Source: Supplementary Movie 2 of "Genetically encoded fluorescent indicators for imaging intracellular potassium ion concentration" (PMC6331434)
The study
The authors build fluorescent protein indicators for potassium ions (K+) from a bacterial K+-binding protein, characterise them as purified proteins, and try them in HeLa cells and in cultured rat cortical neurons and glial cells.

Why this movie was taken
It is part of a test of imaging K+ and calcium together in one cell. A dissociated cortical neuron (from E18 Sprague Dawley rat, in culture) expresses two indicators: GINKO1 (left panel, green; brighter when K+ inside the cell rises) and K-GECO1 (right panel, red; brighter when calcium rises). Both panels show the same field, the neuron's soma region. In these experiments neurons were stimulated by brief perfusion, either with glutamate (500 µM, 30 s) or with high extracellular K+ (30 mM, 60 s); the movie's description does not say which was used here, or when it was applied. Scale bar 5 µm. Frame interval and total duration are not stated.

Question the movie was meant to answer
Do the green and red signals in the neuron change over time, and if so, how, when and where in the cell?

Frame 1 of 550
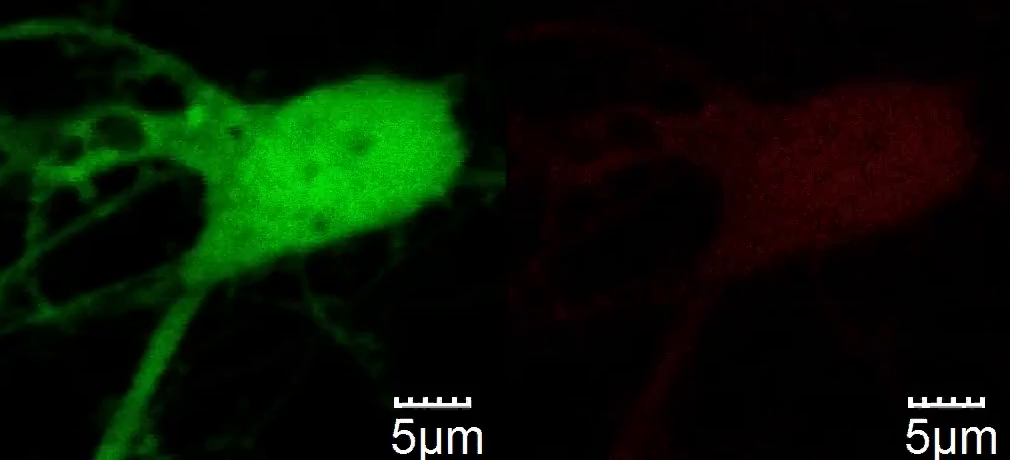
This cultured cortical neuron appears to be at rest, with K+ high inside and free calcium low. GINKO1 is bright throughout the soma and into the thick process leaving its base and the branching neurites on the opposite side from its blunt end, while K-GECO1 is only faintly visible over the same shape. One frame cannot give concentrations, because brightness also depends on expression and detector settings; these levels serve as the baseline. Both indicators seem to fill the cell diffusely, and the few small dark spots in the soma are probably organelles or nucleoli that exclude them.

In neurons generally, the Na+/K+-ATPase holds internal K+ at well over 100 mM, and pumps and exchangers keep calcium near 100 nM. Glutamate would open AMPA and NMDA receptors, letting Na+ and calcium in while K+ leaves through receptor and voltage-gated channels. Raised external K+ would instead depolarise the membrane by shrinking the K+ gradient, opening voltage-gated calcium channels with less net K+ loss expected.

The experiment asks whether both ions can be followed together. Calcium can rise manyfold, whereas K+ should change by only a fraction, so K-GECO1 should respond more strongly. GINKO1 is also pH-sensitive, so any dimming could partly reflect acidification.

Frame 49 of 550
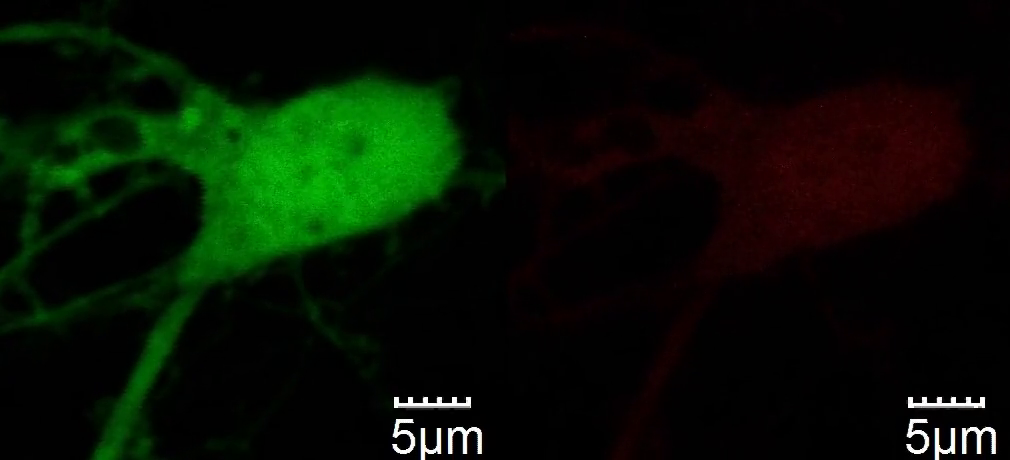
The neuron still appears to be at rest. K-GECO1 stays faint and even in the soma and processes, with no calcium rise above the flicker, so there is no sign yet that glutamate receptors or voltage-gated calcium channels have opened on a large scale. The soma also keeps its outline, without the swelling that a heavy load of Na+ and water could cause.

GINKO1 does dim modestly, mostly by about frame 17, and then nearly levels off. The loss affects the soma and the thick process together, with no starting point or travelling front. A real K+ loss large enough to show would probably need strong depolarisation, and calcium would be expected to rise with it. The early drop that flattens is more likely the fluorophore bleaching or settling into a light-adapted state as scanning begins, though a small K+ or pH shift cannot be excluded. The later, dimmer plateau is therefore a better K+ baseline than frame 1.

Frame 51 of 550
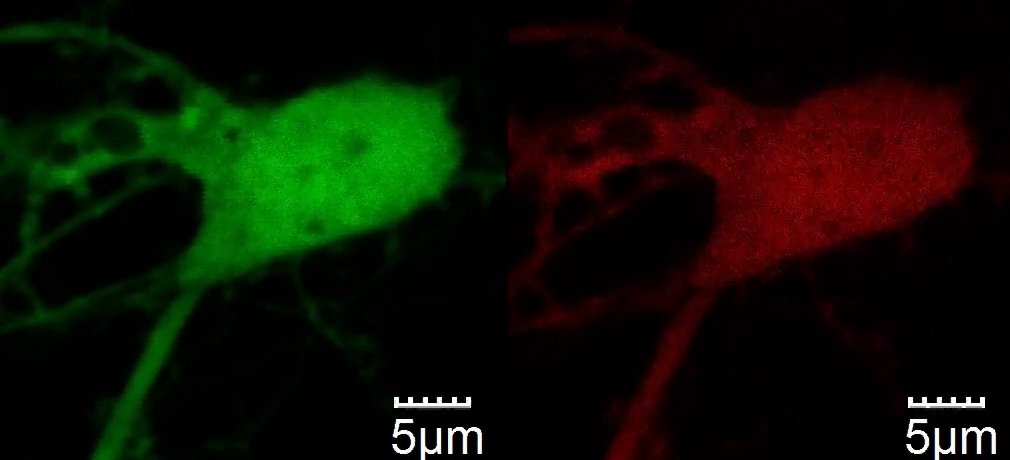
The neuron has abruptly begun to respond: free calcium rises throughout it between frames 50 and 51. K-GECO1 reaches nearly three times its resting signal, brightening in the soma, thick process and branching neurites together. No starting point is resolved, as expected if depolarisation spread along the membrane and opened calcium channels almost everywhere between two scans. The neurites and their junctions with the soma gain relatively more than the thick middle of the soma, which was brightest before. Thin processes have more membrane per volume, and calcium probably takes longer to reach the soma's interior and nucleus. The soma also gains more on its lower side; if each frame is scanned line by line from the top, that part could simply have been recorded later in the rise. Neurites at the same height as the soma still lead it, so the lead of thin processes is not only a scanning effect.

The stimulus has probably just arrived, but glutamate receptors and voltage-gated channels opened by high K+ could both produce this rise, as could a spontaneous burst of firing. GINKO1 shows no clear matching step. Any net K+ loss should take longer to dent such a large internal pool, so K+ efflux may already have started unseen.

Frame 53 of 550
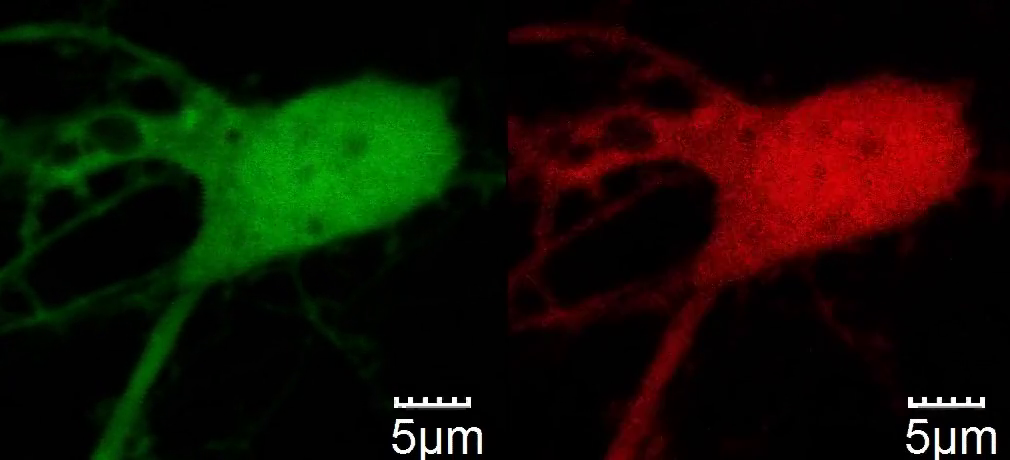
Calcium now fills the neuron's interior. K-GECO1 brightens strongly between frames 51 and 52, then more slowly to frame 53, when the cell is at more than four times its resting signal. The thick, rounded part of the soma gains most and has caught up with the neurites and thick process, which had covered more of their rise by frame 51. This supports the earlier idea that calcium rises first where there is much membrane per volume and reaches the deep cytoplasm, and probably the nucleus, slightly later. The slowing may mean that entry is meeting buffers and pumps, or that the indicator is nearing saturation.

GINKO1 now dims steadily, by about a tenth by frame 53, in the soma, thick process and neurites together. The loss is clear from frame 52, just after calcium began to rise, and frames 52 and 53 take similar steps. Net K+ leaving through channels opened by depolarisation could do this, and would favour glutamate over high external K+. Acidification could do it too, since calcium pumps import protons as they export calcium, so the direction alone does not identify the stimulus. Swelling is unlikely to dilute the indicator much, because the soma's outline holds.

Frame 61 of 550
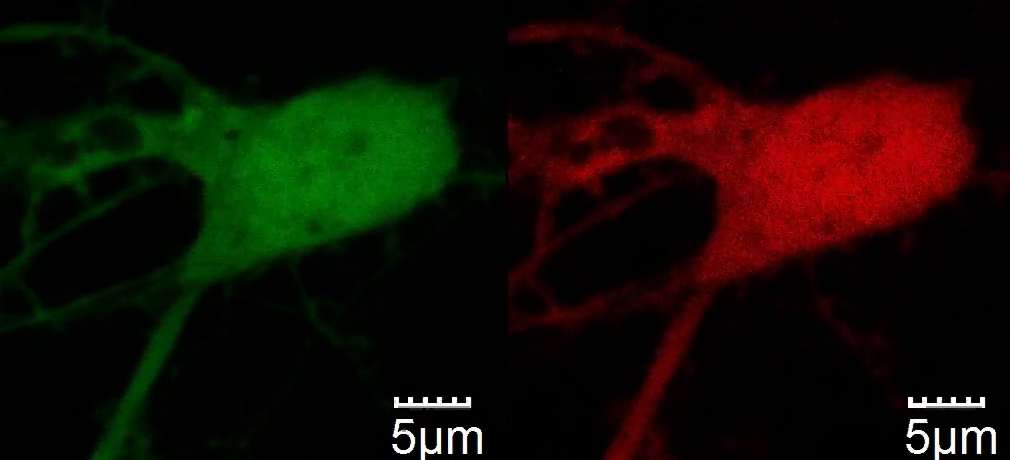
The neuron has passed its calcium peak and stays heavily loaded while its GINKO1 signal keeps running down. K-GECO1 peaks near frames 54-55 at about four and a half times rest, then slips a little in the soma, neck and processes by frame 61. The purified indicator rises 12-fold and half-saturates at 165 nM calcium (PMC5771076), so a neuron with some calcium at rest could bring it close to saturation. The true calcium peak may be higher, and its fall larger, than this signal shows.

GINKO1 dims progressively, losing about a third of its pre-response signal by frame 61, in soma, thick process and neurites together. A calcium step followed by a GINKO1 ramp is what net K+ efflux would produce if K+ left faster than the Na+/K+-ATPase could return it. The size of the loss argues against K+ alone, however. Purified GINKO1 half-saturates near 0.4 mM K+, so a moderate fall from the normal level of over 100 mM should hardly change its binding, while its pKa of 7.4 makes it very sensitive to acid (PMC9481166). Acidification from calcium extrusion and metabolism, which would also build up gradually, is therefore a leading explanation, and it could follow either stimulus. The soma's outline still holds, so dilution by swelling remains an unlikely main cause.

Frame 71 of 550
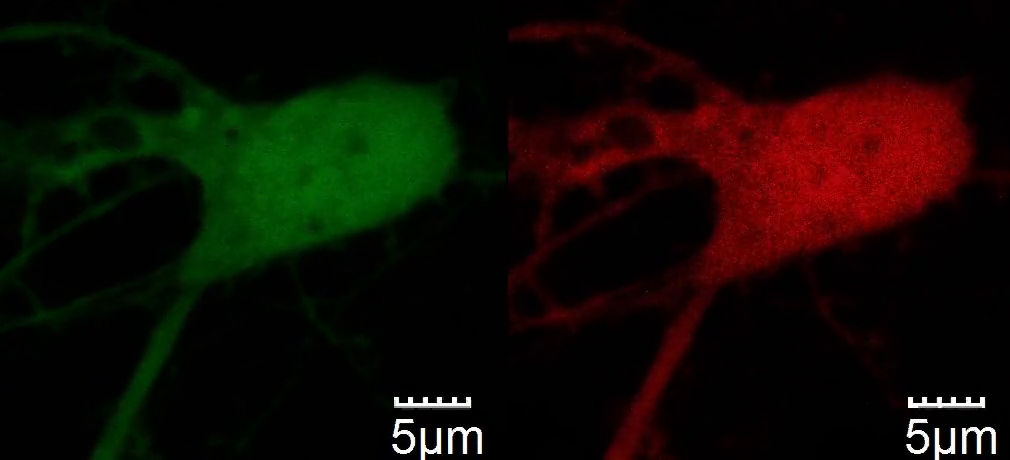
The neuron remains calcium-loaded, but its load keeps easing while GINKO1 keeps falling. K-GECO1 dims by about a tenth in the soma and processes, far more slowly than it rose, and stays well above rest. Calcium pumps, exchangers and mitochondria are probably outpacing entry as receptors desensitise or calcium channels inactivate. If the indicator is near saturation, the true calcium fall could be larger than it looks.

GINKO1 dims throughout the cell to a little over half its pre-response level, with the loss slowing toward frame 71. Acid loading may be nearing balance with the neuron's acid extruders. Any net K+ efflux may also be slowing as the Na+/K+-ATPase, driven by raised internal Na+, works to return K+. The absence of recovery means that whichever process is responsible has not yet been overtaken.

Because both signals now fall together, a shared cause such as acidification could contribute to K-GECO1's decline too, and bleaching may add to it. The steady soma size and still-distinct dark spots argue against marked swelling or focus loss.

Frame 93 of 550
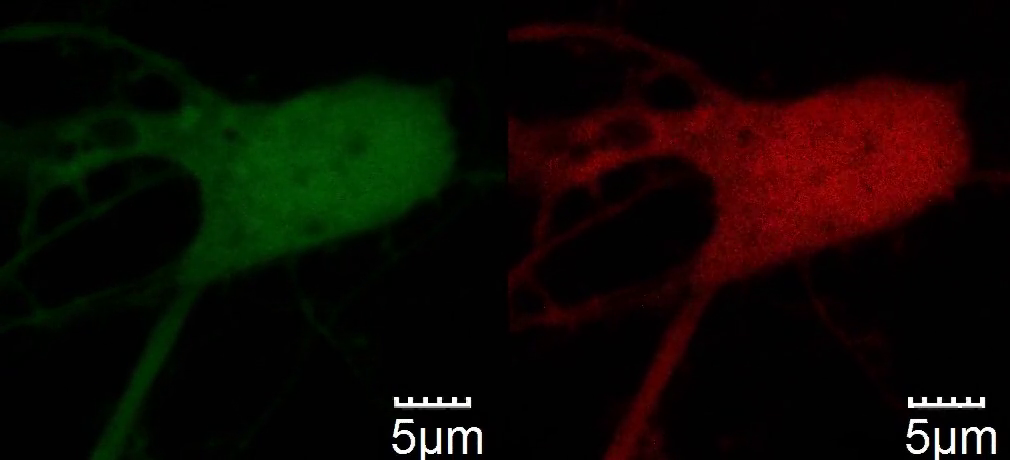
The neuron is still clearing its calcium load slowly, while its GINKO1 signal reaches a floor. K-GECO1 fades by about the same proportion in the soma, neck, neurites and thick process through frame 93, roughly a sixth to a fifth, with no second rise, yet stays at about three times rest. So even a decline suggests that entry and export are shifting together over the whole membrane, without one compartment emptying ahead of another; bleaching would also act evenly. Mitochondria that took up calcium may be releasing it again, and continued entry or an indicator near saturation could also keep the decline shallow.

GINKO1 loses about a further fifth of its signal, in soma and processes alike, and flattens in the last frames at a little under half its pre-response level. Acid production and removal may have come into balance, or net K+ loss may have been met by reuptake through the Na+/K+-ATPase, but nothing has visibly recovered. The outline and dark spots hold, so the neuron shows no obvious swelling or blebbing.

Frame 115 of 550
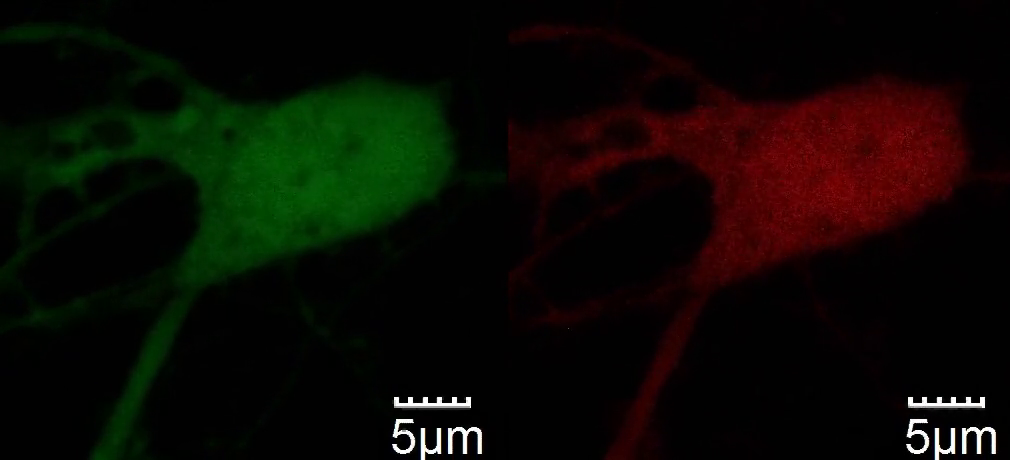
The neuron passes a turning point: calcium drops abruptly and its GINKO1 signal turns upward. K-GECO1 falls slowly to about frame 105, then roughly three times faster to about frame 113, before the fall eases again near twice its resting signal. The neurites and thick process lose about a third of their signal over the interval, while the soma, margin and interior alike, loses about a fifth to a quarter. This echoes the order of filling, because pumps and exchangers in the plasma membrane empty thin processes faster than the bulky soma. So sudden a break suggests that calcium entry ended quickly, probably as the stimulus washed out and the membrane repolarised, and that export was then unopposed.

GINKO1 reaches its minimum around frames 93-100 and brightens modestly from about frame 104, faster once calcium drops, in the soma and thick process together. Acid extruders would restore pH once fewer protons enter through the calcium pumps, and the Na+/K+-ATPase, driven by accumulated Na+, would refill any lost K+. Bleaching cannot explain this rise, and the opposite trends weaken the case for a single cause behind both signals.

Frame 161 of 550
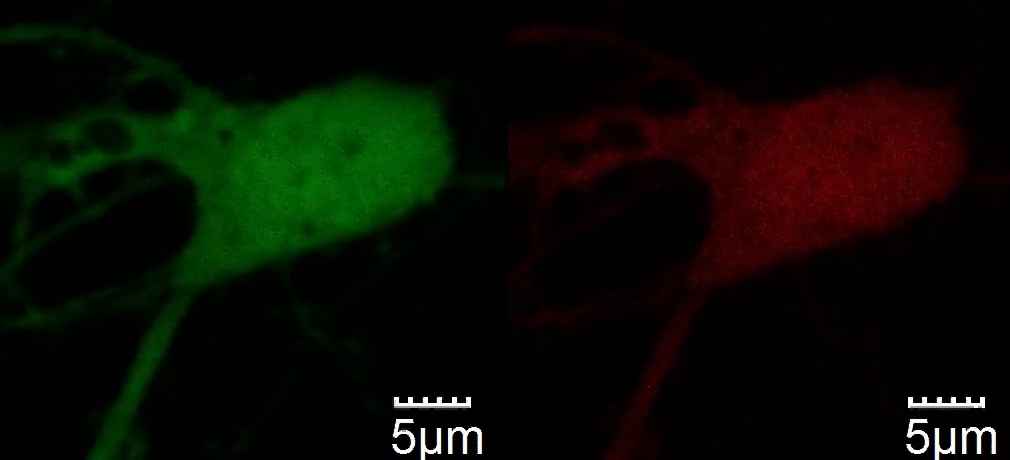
The neuron keeps restoring its internal ions: it is clearing the remaining calcium while its GINKO1 signal climbs. K-GECO1 fades mostly by about frame 146 and then more slowly, as expected if export by pumps and exchangers slows when less free calcium remains. Mitochondria handing back stored calcium could also stretch the tail, and the neuron is still well above rest. The soma loses about a fifth of its signal, whereas some of the neurites, which had already emptied further, lose less, so the bulky soma is now catching up.

GINKO1 brightens by a fifth or more in soma, thick process and neurites together, so the rise at frame 115 was the start of a lasting recovery, though it has regained only about a third of what it lost. Recovery from acidification would fit, because calcium pumps import fewer protons as calcium falls while acid extruders restore pH. K+ uptake by Na+/K+-ATPase all over the membrane, with K+ diffusing quickly inside, would look equally even. The preserved outline and absence of a second calcium rise suggest that the neuron has withstood the stimulus so far.

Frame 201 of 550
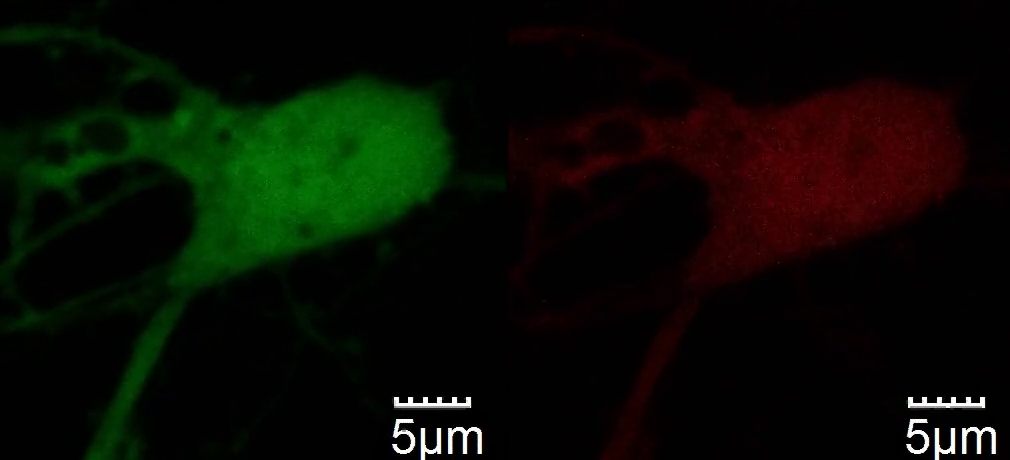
The neuron continues a slowing recovery, still removing calcium while its GINKO1 signal edges upward. K-GECO1 fades through soma, neck and processes alike, mostly by about frame 188 and only slightly afterwards, with no rebound. It still shines at about one and a half times its resting level. Low-capacity, high-affinity calcium pumps probably do most of this clearance, against a small return from mitochondria, although bleaching could add to so gradual a loss.

GINKO1 gains roughly a tenth in the soma and less in the thick process, while the neck and neurites barely change, so its recovery is slower than before frame 161. It stands at about two thirds of its pre-response level, with little more than a third of the loss regained, so the neuron is far from restored. The Na+/K+-ATPase would slow like this as it exports the Na+ that drives it, and acid extruders would slow as pH nears its set point; bleaching could hide some of the gain. The soma and its processes remain intact, so the neuron shows no sign of delayed injury.

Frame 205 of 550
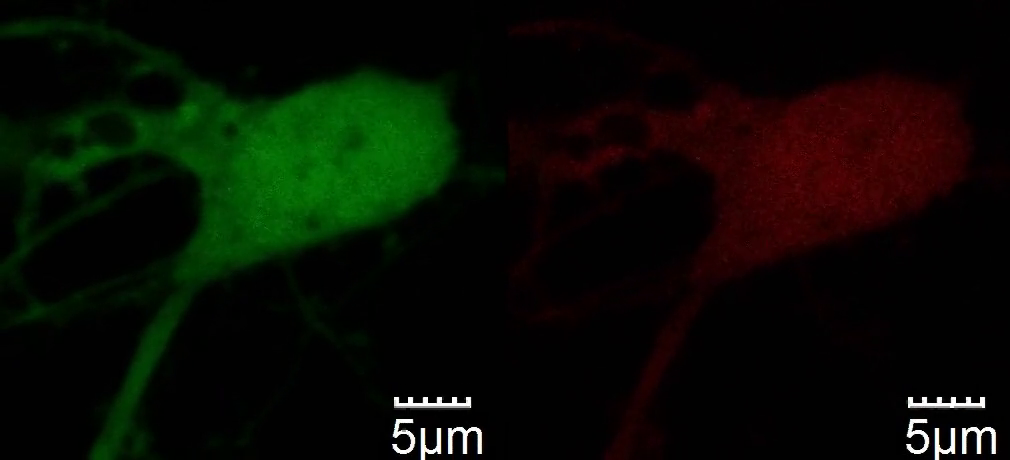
The neuron makes no new response over these four frames. K-GECO1 stays dim and diffuse in the soma, neck and processes; any further fading is within its flicker. Calcium clearance has therefore become too slow to resolve over so few frames, and nothing suggests that receptors or calcium channels have reopened on a large scale, since the earlier response produced an obvious rise within one frame.

GINKO1 also holds nearly steady in the soma and thick process, still about a third below its level before the response. Four frames are too few to tell whether K+ refilling or the return of pH has stalled or is only slow. The soma, its dark spots and the surrounding neurites shift together by just under half a micrometre in each of two steps, which points to movement of the sample or field rather than swelling or active motility. The soma keeps its shape, so this interval adds no sign of injury.

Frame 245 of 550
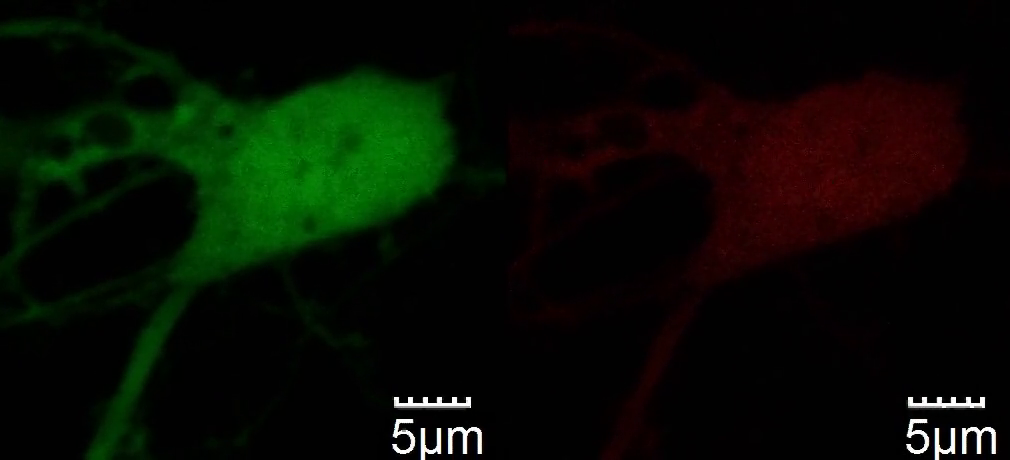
The neuron is still clearing its calcium load, while its GINKO1 signal goes on recovering in the soma. K-GECO1 dims gradually and without rebound from frame 205 to 245, by about a sixth in soma, neck and thick process alike, and remains slightly above rest, so the apparent halt at frame 205 was only a fall too slow to see over four frames. Such evenness suggests that diffusion has evened out calcium inside the cell and that export across the plasma membrane, or mitochondrial return, now sets the pace. Bleaching of K-GECO1 could contribute to so slow and uniform a loss.

GINKO1 gains nearly a tenth in the rounded soma, which is probably mostly nucleus, but hardly changes in the neck, thick process and peripheral cytoplasm. K+ and protons should equilibrate between nucleus and cytoplasm within a few frames, so a slow difference probably owes something to the focal plane, on top of a continuing slow recovery of pH or K+. The soma and neurites stay intact, without swelling or beading.

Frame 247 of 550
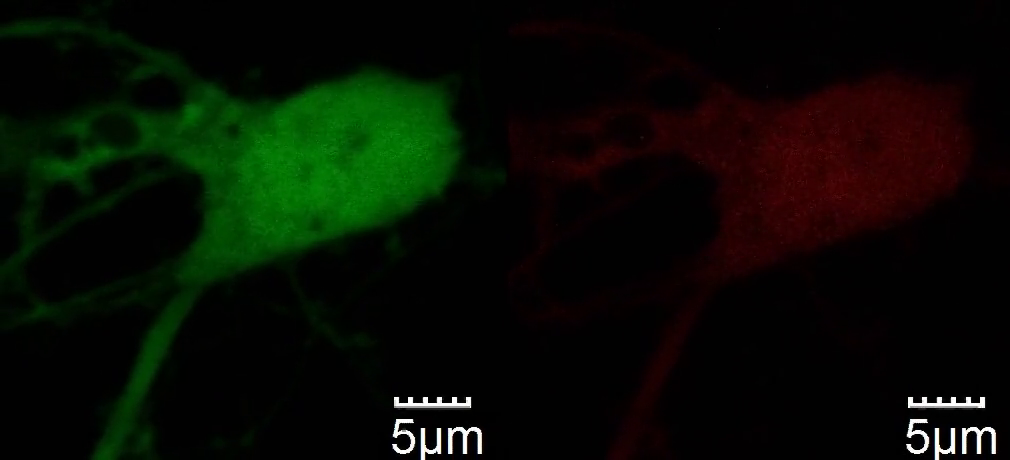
The neuron makes no visible new response over these two frames. K-GECO1 stays dim and diffuse in the soma, neck and processes, with differences no larger than its flicker, so calcium channels and receptors have not reopened on a large scale. GINKO1 also holds steady; two frames are too few to show a slow recovery of K+ or pH.

The soma, its dark spots and the neurites all shift together by nearly half a micrometre in both channels, spread over the two frames. The neuron keeps its shape and size, and the step reverses a slow slide of the whole cell that had built up beforehand, so this is probably the stage being re-centred, though a disturbance from perfusion remains possible. Swelling or motility would not carry every part along equally. If a solution change caused it, the neuron has not yet reacted, whereas the first stimulus raised calcium within one frame.

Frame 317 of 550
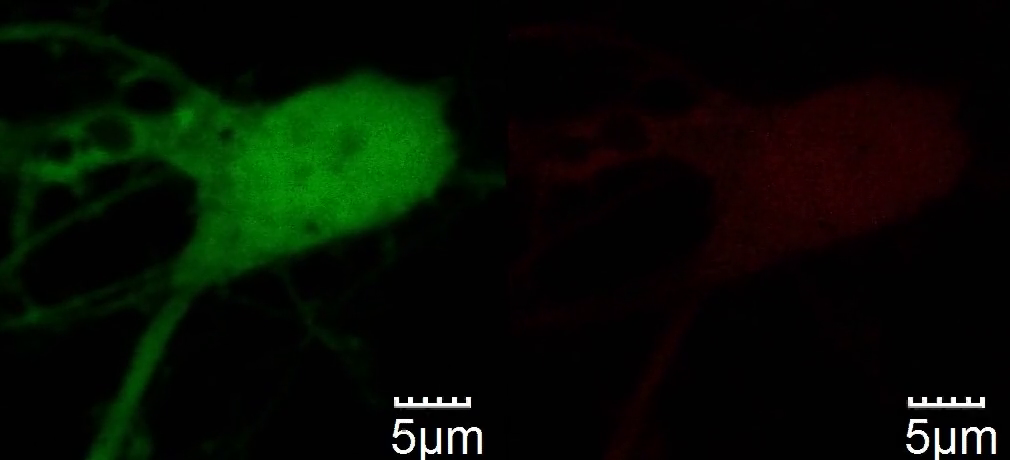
The neuron's K-GECO1 signal returns to and then passes below its resting level, while GINKO1 keeps recovering. K-GECO1 dims steadily and without rebound, losing about a third of its signal in the soma and rather less in some processes; the soma crosses its pre-response level by about frame 300. Calcium pumps and exchangers have probably brought free calcium close to rest over this stretch, with mitochondria slowly handing back what they stored. By frame 317 the signal is somewhat below that level. Calcium may have dropped below an initially raised rest, but K-GECO1 bleaching is the simpler explanation, since the indicator also faded slightly before the response.

GINKO1 gains about a tenth in soma, neck and thick process together, and more in the neurites, to reach about three quarters of its pre-response signal. Bleaching cannot produce such a rise, so the neuron is probably still restoring pH, K+ or both, long after most of the calcium has gone. No calcium rise followed the small shift at frame 247, which supports mechanical movement rather than a new stimulus. The soma and processes keep their shape, without swelling or beading.

